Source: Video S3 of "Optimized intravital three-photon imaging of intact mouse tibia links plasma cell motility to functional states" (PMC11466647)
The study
The authors set up a three-photon microscope with a high pulse-energy 1650 nm laser of variable repetition rate, to film marrow inside the intact tibia of living, anaesthetised adult mice without thinning the bone.

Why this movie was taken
It tests fast imaging of blood flow at 3 MHz repetition rate. The mouse is Prx1:tdRFP: mesenchymal stromal cells and their progeny express tdRFP (magenta). Green is third harmonic generation (THG), a label-free signal that arises at refractive index differences such as lipid membranes; erythrocytes are known from earlier work to give it. Single 2D plane, one merged panel, with title cards. First part: 400 × 400 µm, one frame per second for 3 min. Last part: close-up in the same region, one frame every 0.5 s for 1 min (200 µm wide in the text, which fits the scale bar; the legend says 150 µm). Scale bar 50 µm in the close-up; clock in h:min:s.

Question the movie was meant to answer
At these frame rates, what movement can be seen in the living marrow, where, and does it differ between places?

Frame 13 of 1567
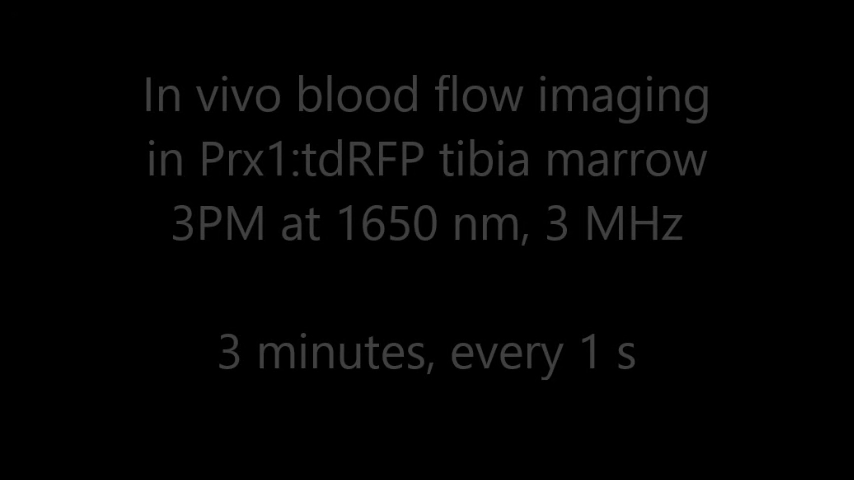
Bone marrow is a blood-forming tissue packed around vessels inside a rigid shell of bone. From other work, arterioles feed a branching network of wide, thin-walled sinusoids, where blood slows and mature cells leave the marrow to join it. Around these vessels, mesenchymal stromal cells form a supporting meshwork, supply factors such as CXCL12 and SCF that hold and maintain blood stem cells, and give rise to bone-forming cells and fat cells. In this mouse, tdRFP marks the Prx1 lineage, so it should outline the fixed stromal framework. THG needs no label and reports optical interfaces, so it should show erythrocytes but also other lipid-rich or granular cells; movement along a vessel path will be the better evidence for blood.

The experiment asks which cells move and where. Sampling once per second sets a limit: a cell travelling at 100 µm/s, plausible for a sinusoid, would cross a quarter of the 400 µm field between frames. Fast flow should therefore appear as a changing pattern, while slow or stalled cells could be followed individually.

The state of the marrow cannot be judged yet, because only the title card is visible, announcing three minutes of recording in living tibia marrow.

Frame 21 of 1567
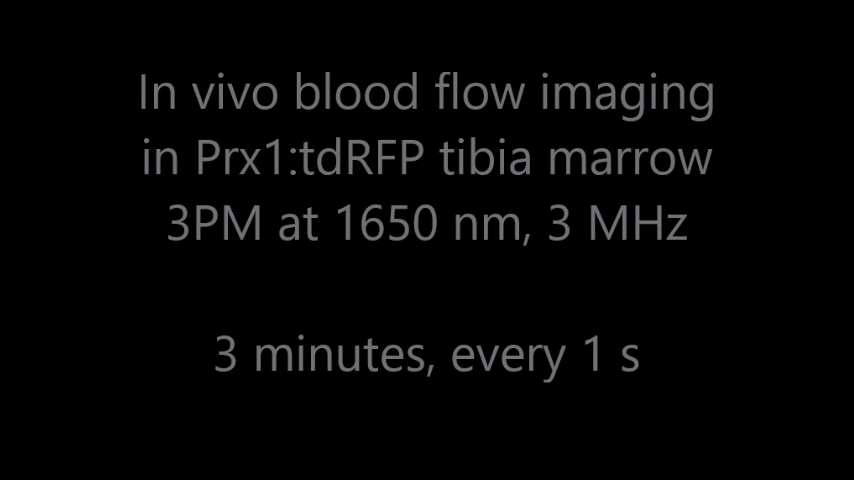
The marrow itself is still not in view: the title card is only fading in, so this interval says nothing about blood, vessels or stroma, and the earlier expectations stand untested.

One point is worth holding ready for the first tissue frames. In a single optical plane, an erythrocyte can vanish either because flow carried it along the vessel or because the vessel leaves the plane, and breathing could shift the whole tissue. The tdRFP stromal cells should serve as the internal reference: if they stay put while the THG pattern changes beside them, the blood cells are moving; if both shift together, the tissue or the animal is.

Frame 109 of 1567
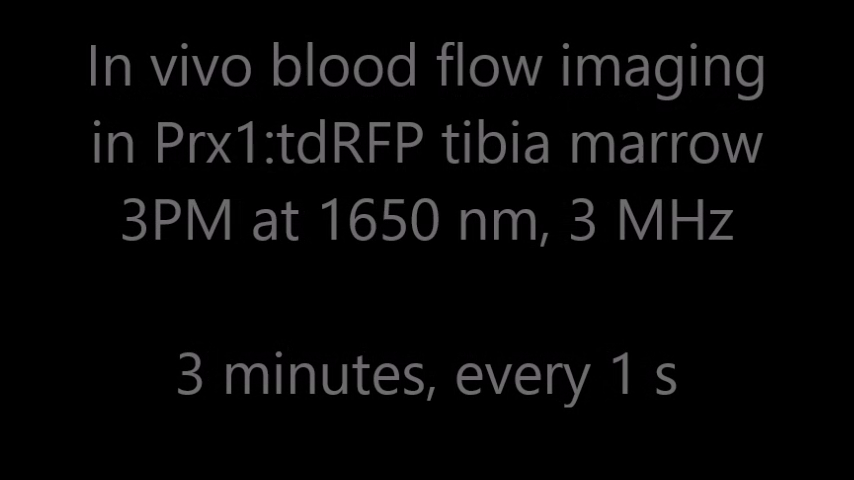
The marrow has still not appeared: the title card brightens and then begins to fade, so this interval shows nothing of blood, vessels or stroma, and no earlier expectation has been tested.

The three-minute span announced on the card does set which processes could show up next. In other intravital work, leukocytes crawling through tissue cover roughly 2 to 10 µm per minute, so in three minutes one would shift by about one to a few cell diameters, whereas blood in an open vessel should exchange its cells from one frame to the next. Stromal cells should barely change shape in that time. A THG-bright cell that stays for many seconds would therefore be resident, crawling or held up in a vessel, and its path relative to the tdRFP stroma would help to tell these apart.

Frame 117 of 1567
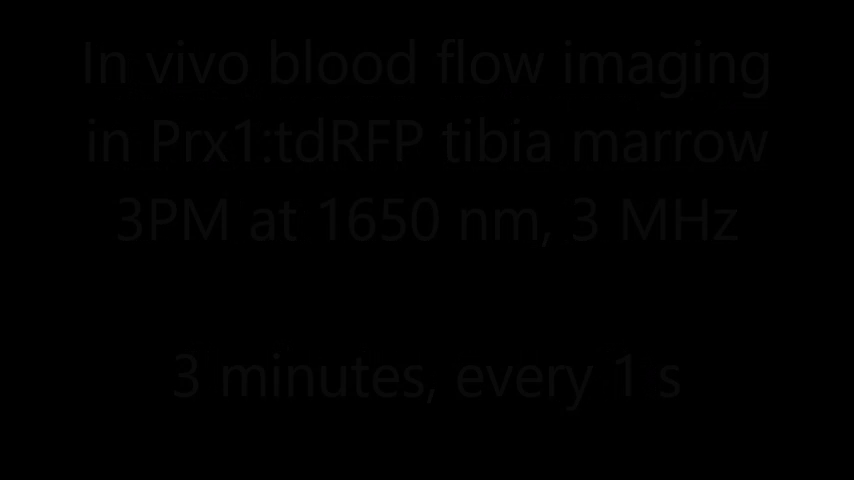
The marrow is still out of view: the title card fades almost to black, with no cell, vessel or stromal outline yet showing, so the interval says nothing about flow.

The remaining part of the question is whether movement should differ between places, and marrow anatomy suggests it could. From other work, sinusoids form a branching, interconnected network, so blood has parallel routes, and cells move more slowly where the total cross-section widens or where a segment's two ends differ little in pressure. Neighbouring segments could then carry fast and slow blood at the same time. A difference that persists at one site would fit this local plumbing, whereas slowing everywhere at once would point to a change in the animal's circulation, for example under anaesthesia.

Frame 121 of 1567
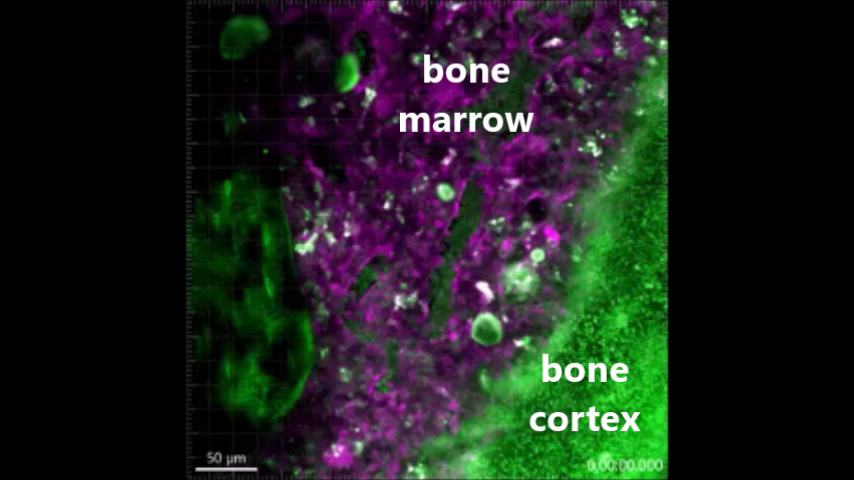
The marrow is now in view, packed against the cortex and threaded by spaces that lack stromal signal. The clock reads zero, so this shows anatomy but not yet flow. Prx1-lineage tdRFP fills most of the tissue between these spaces as a dense, patchy texture, broader than the thin meshwork I expected. One straight, tdRFP-free channel, about 15 to 20 µm wide and over 100 µm long, carries faint, even THG, which suits a sinusoid whose erythrocytes blur together as they pass. Away from the cortex lies a much larger compartment, about 200 µm long, with uneven THG streaks and a curved edge. It could be a large venous sinus, and its change over time will test that.

Round bodies with THG rims, roughly 15 to 25 µm across, are probably adipocytes, with lipid bending light at their surface. Clumps bright in both channels may be granular or autofluorescent cells. The cortex also gives strong THG, so the signal alone does not identify blood.

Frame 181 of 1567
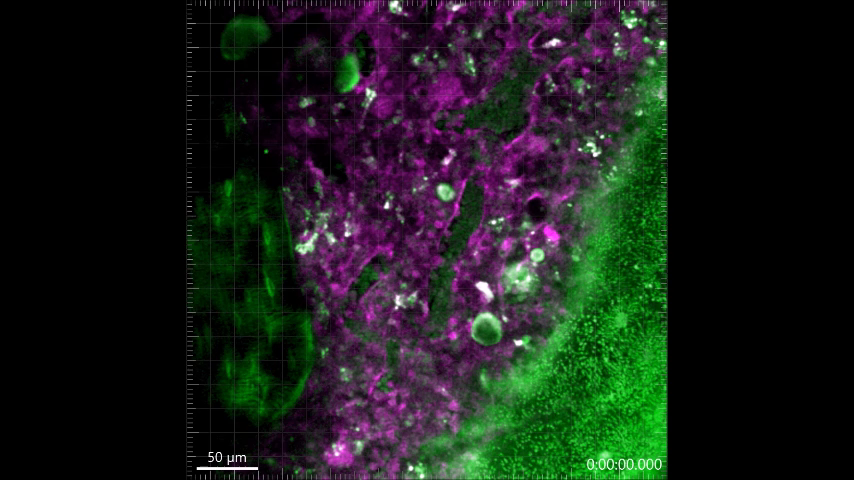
The marrow shows no event yet: this view and the softer one before it are the same moment, because the THG grain inside the straight channel matches in detail, so their differences say nothing about movement. What the sharper view adds is anatomy, and a fixed reference for blood. Prx1-lineage tdRFP forms thin, bright lines along both sides of the straight channel and around a wider space nearby, roughly 50 µm across and previously hidden by the label. These are probably perivascular stromal cells along sinusoid walls. Both lumens hold weak, finely grained THG, as expected of packed erythrocytes, and narrow THG-free strips along their walls are probably plasma.

The large compartment keeps the same streaks and curved edge, so it offers no sign of mobile contents so far.

The cortex's fine THG dots are probably canaliculi, the narrow channels carrying osteocyte processes, cut across by the plane. The rimmed bodies remain presumed adipocytes.

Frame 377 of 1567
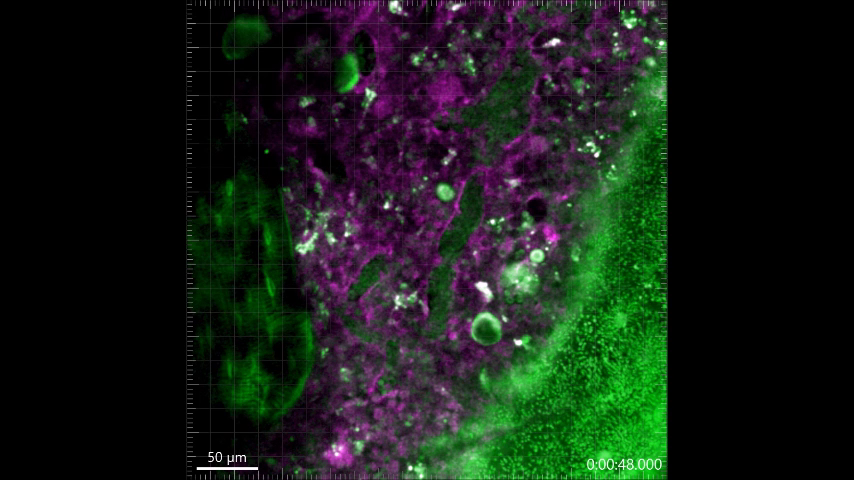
Blood creeps through the lower segment of the straight sinusoid: over the first 48 s its fine THG grain advances toward the wide sinus at about 1 µm/s, while the tdRFP stroma and granular cells stay put. In the upper segment and the wide sinus the grain reshuffles every second without a common direction, so cells there move too far between images, or are too tightly packed, to be matched. Neighbouring displayed images share noise, so each probably blends about two scans, which also hides fast cells.

Small THG-poor strips, probably plasma, scallop the straight sinusoid's wall for the first 20 s and fill by about 0:35. Its tdRFP border holds still, so cells shifting across the lumen explain this better than dilation. Slight depth drift may add to it, because the large presumed adipocyte's interior dims by about a tenth while its rim hardly changes; the even loss of tdRFP, about 13%, suits bleaching.

Near the cortex, two round THG bodies reach the rim of a dark, round lumen at about 0:46. The large compartment's streaks hardly move, so they are probably fixed fibres or wall.

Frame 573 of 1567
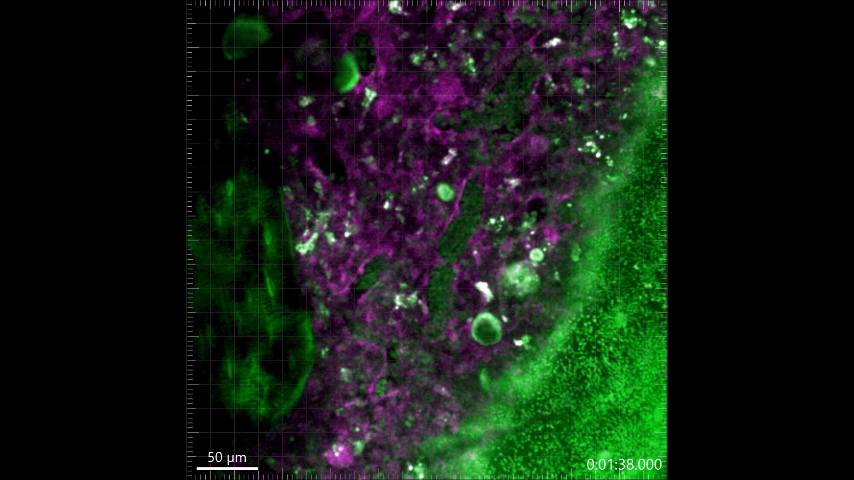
Single erythrocyte-sized cells now cross the round lumen near the cortex, slowly and in one direction. Two THG bodies of about 6 to 7 µm leave its rim beside the granular cells at about 0:54 and drift to the cortex-facing side by 1:18, at about 0.5 µm/s. A looser group follows from about 1:10 and has largely passed by 1:34, when the next pair enters. Each dims as it crosses, probably because it leaves the plane. Steady one-way drift fits slow, cell-poor flow rather than a full stall.

The wide sinus loses cells: from about 1:20 round bodies separate, a plasma-like pocket widens along its wall, and THG-free area in the lumen's centre rises from about 5% early on to nearly 20% by 1:36. Stable tdRFP borders favour a local change in cell supply over tissue motion.

The straight sinusoid stays dense, apart from a THG-free gap along the wall of its lower segment at about 1:13 to 1:20; cells there still creep toward the wide sinus at about 1 µm/s. The narrow lumen beside it thins briefly at about 1:00 to 1:10.

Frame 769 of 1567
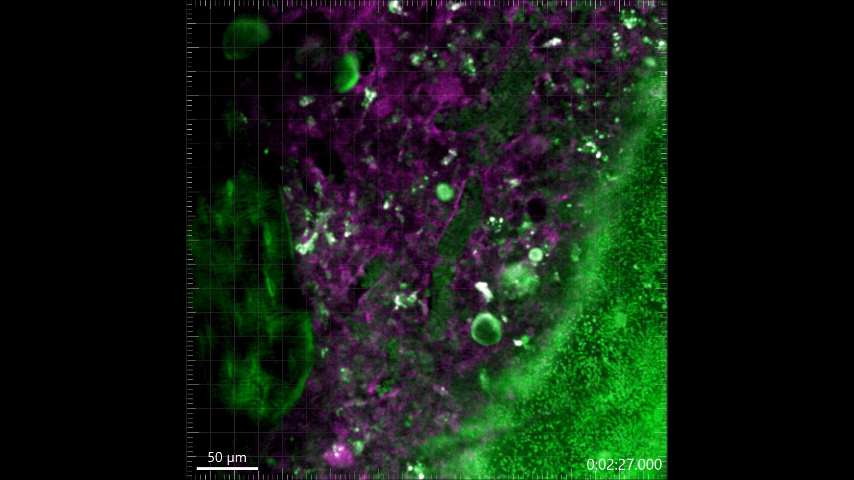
Blood supply keeps fluctuating in each vessel separately, against a background of slow flow. In the round lumen near the cortex, the last pair of erythrocyte-sized THG bodies creeps to the cortex-facing side at about 0.3 to 0.4 µm/s, and the final one fades there at about 2:06. The lumen then holds no cells to 2:27; plasma may still pass through it, since clear plasma gives no THG.

The wide sinus does not recover fully. Its larger wall gaps close by 2:27, but THG-free area in the lumen's centre is still about 20%, several times its value in the first minute. The straight sinusoid also develops gaps, at its upper end from about 1:58 and in its lower segment at about 2:13 to 2:20, while cells in that segment keep creeping toward the wide sinus at about 1 µm/s. The narrow lumen beside it is emptiest at about 1:42 to 1:48 and refills only partly.

The tdRFP borders keep their places. These differing time courses favour uneven sharing of cells between connected branches, with shifting pressure as one possible cause; a slow change of depth could contribute to the lasting gaps.

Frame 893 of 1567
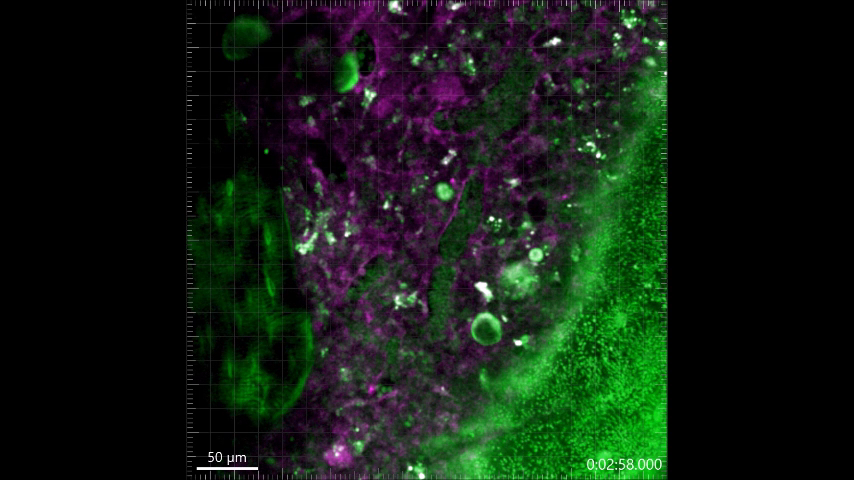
Erythrocytes return to two of the vessels as the three minutes end. In the wide sinus, THG-free area in the lumen's centre falls from about 20% to 11% by 2:42, still above its early value, so recovery is partial. The narrow lumen beside the straight sinusoid refills almost completely by 2:42. The straight sinusoid stays mostly dense, but gaps persist at its upper end. The round lumen near the cortex holds no erythrocyte-sized bodies.

A compact tdRFP body, about 5 to 6 µm, slides along the wide sinus's wall from about 2:31 to 2:38, covering roughly 10 µm in 8 s away from the straight sinusoid. That is far faster than cells usually crawl through tissue, so slow flow near the wall or rolling probably carries it. It may be a labelled cell or a fragment; one passage cannot say which.

At the tip of the side pocket, a round THG body of about 7 to 8 µm stays within 1 to 2 µm of one spot for the whole interval while neighbouring grain changes. It is slightly larger than the erythrocytes here, and may be a leukocyte or an erythrocyte held where flow is weak. Granular cells also stay put.

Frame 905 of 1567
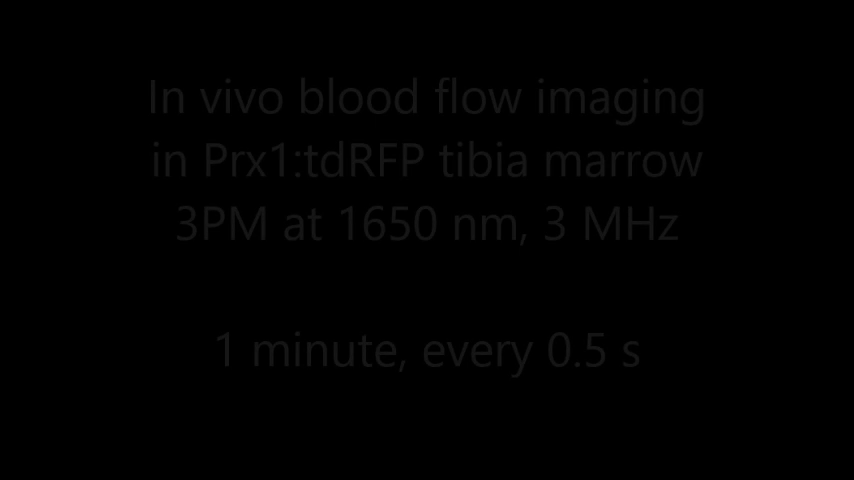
The first three minutes close with no further change in the marrow, and the card now announces one minute at 0.5 s per frame, so this interval adds no evidence about flow.

Faster sampling should help most where blood is slow or sparse. In densely packed blood, erythrocytes sit roughly 7 to 10 µm apart, so a cell can be matched reliably only if it moves less than about half that spacing between frames, which means below about 10 µm/s. Isolated cells in plasma could be followed at higher speeds. The main sinusoid lumens may therefore still show only changing grain, while a side pocket or thin branch could reveal single cells.

One caution applies to the intermittency I described: heartbeat, and perhaps breathing, is too fast for these frame rates, so a single-frame change could be a sampled pulse. Slowing that persists over many frames would be stronger evidence of altered flow.

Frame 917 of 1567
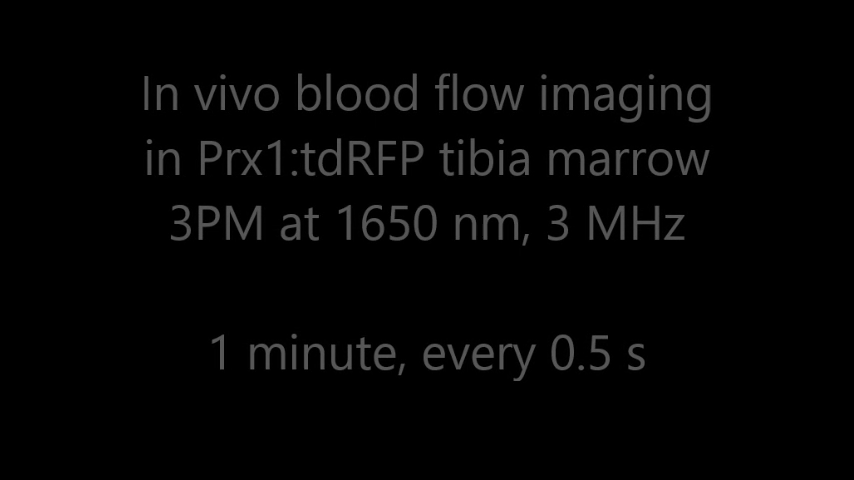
The marrow is still out of view while the title card for the faster recording brightens, so this interval adds nothing about blood, vessels or stroma, and the uneven supply described earlier is neither supported nor weakened.

One limit matters for the near-empty lumen by the cortex. THG reports cells and other optical interfaces but not clear plasma, so a lumen without THG bodies is not necessarily without flow. The single cells that drifted across it in one direction show that it can pass blood slowly. In artificial microvascular networks, erythrocytes divide unevenly at forks, so branches carry very different cell densities (PMC6941945); the slower branch commonly receives fewer cells than its share of plasma, an effect called plasma skimming. A weakly fed marrow branch could therefore carry plasma with only an occasional erythrocyte. In the close-up, isolated cells drifting steadily would favour the same slow, cell-poor flow, whereas cells that hold their positions over many frames would favour a local stall or attachment to the wall.

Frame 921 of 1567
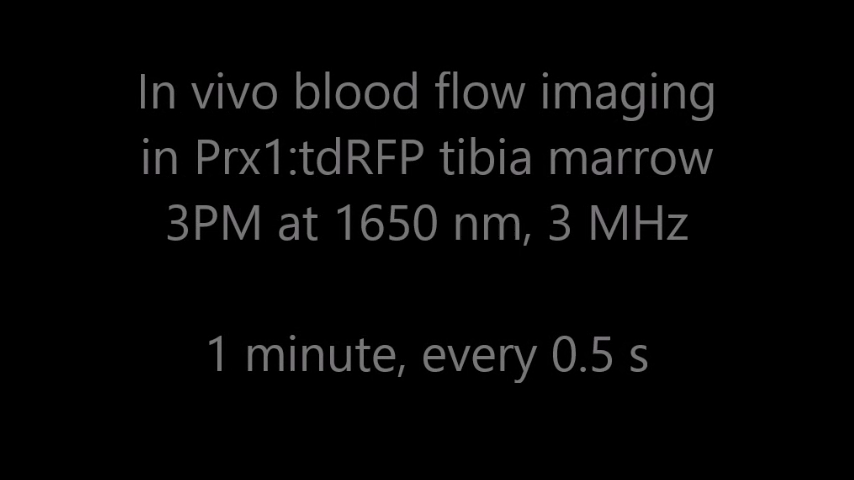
The marrow is still hidden while the title card keeps brightening, so this interval shows no blood, vessel or stroma and changes none of the earlier readings.

The faster recording may help with one open question: whether the larger THG body in the sinus's side pocket was a leukocyte or a few clustered erythrocytes, if the close-up includes that pocket. In other microvascular beds, leukocytes roll or stick along the vessel wall through selectins and integrins, moving much more slowly than the erythrocytes beside them. A single granular body that keeps its shape and creeps along or holds to the wall while the neighbouring THG pattern changes would favour a leukocyte. A clump that changes shape or breaks into bodies of 6 to 7 µm would favour erythrocytes gathered by weak flow.

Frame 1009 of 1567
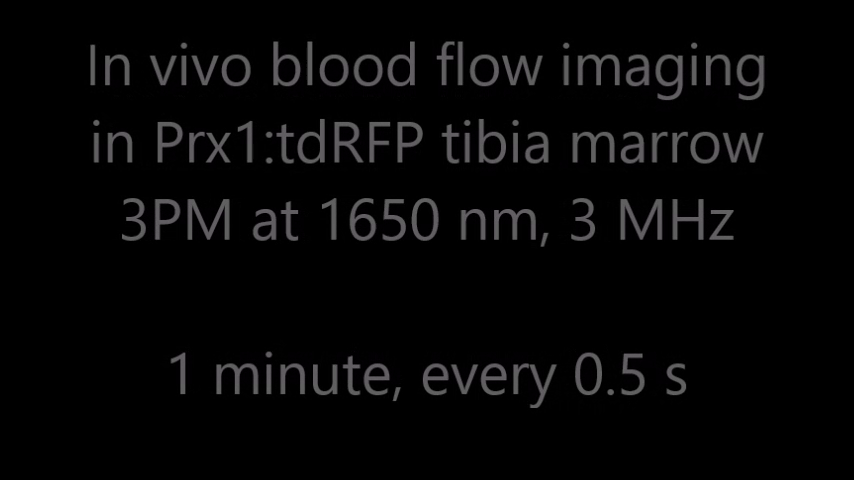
The marrow is still out of view: the title card brightens and then fades, so this interval adds nothing about blood, vessels or stroma.

The rigid bone shell gives one more thing to test. Marrow can hardly change its total volume, so a sinusoid can widen only if blood or fluid leaves elsewhere in the cavity. Short-lived changes in supply are therefore more likely to reflect redistribution of erythrocytes and plasma among connected branches than large changes in vessel calibre. If the tdRFP-lined walls stay in place in the close-up while the THG pattern between them changes, that would favour redistribution.

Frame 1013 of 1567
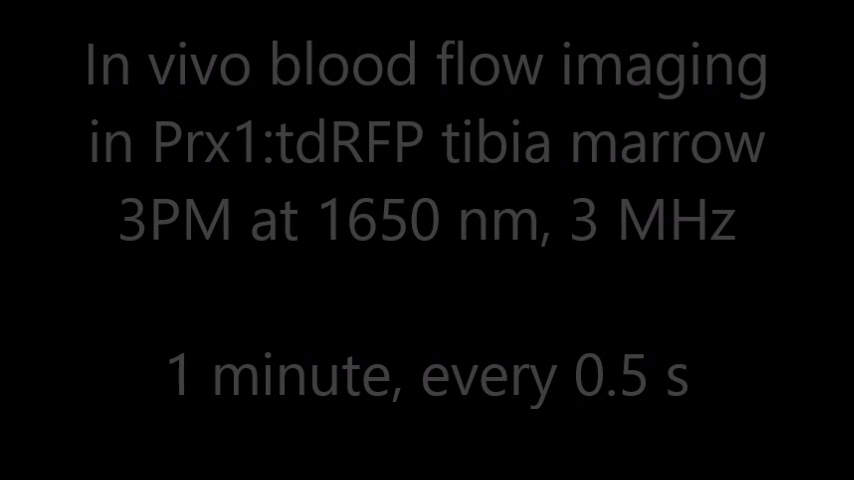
The marrow is still hidden as the title card fades, so this interval adds no evidence about blood, vessels or stroma.

The look of the THG signal is a poor guide to speed by itself. If one scan of the 400 µm field fills the one-second interval, the beam sweeps past a 6 µm erythrocyte in about 15 ms. At 100 µm/s, the cell moves only about 1.5 µm in that time and should still look nearly round, although it cannot be matched in the next frame. In other THG work, erythrocytes stayed recognisable when flow was slow relative to scanning and became lines only when it was fast (PMC4059650). Grain could therefore reflect dense packing, low signal or averaging as well as speed, and round bodies could be sparse rather than slow. In the close-up, stretched or sheared cells would favour fast flow, while round cells traceable across several frames would favour slow flow.

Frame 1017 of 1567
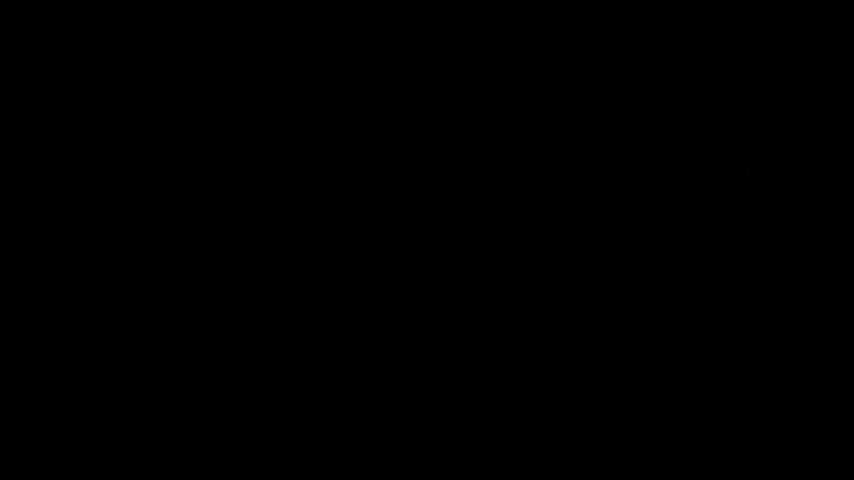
The marrow stays out of view as the title card fades to black, so this interval shows no blood, vessel or stroma and leaves every earlier reading unchanged.

Direction is known only where blood was slow: in the lower straight sinusoid it crept toward the wide sinus, and single cells crossed the round lumen toward the cortex. In an interconnected sinusoid network, a segment joining two channels of nearly equal pressure can slow, or even reverse, when pressure shifts slightly at either end. This is one possible cause of the changing erythrocyte supply in the first recording, but nothing seen so far shows a reversal. If the close-up resolves single THG bodies in a slow branch, steady displacement one way would support sparse through-flow. Back-and-forth movement between fixed tdRFP-lined walls would instead favour a segment with little net pressure difference, or a pulse sampled at different phases.

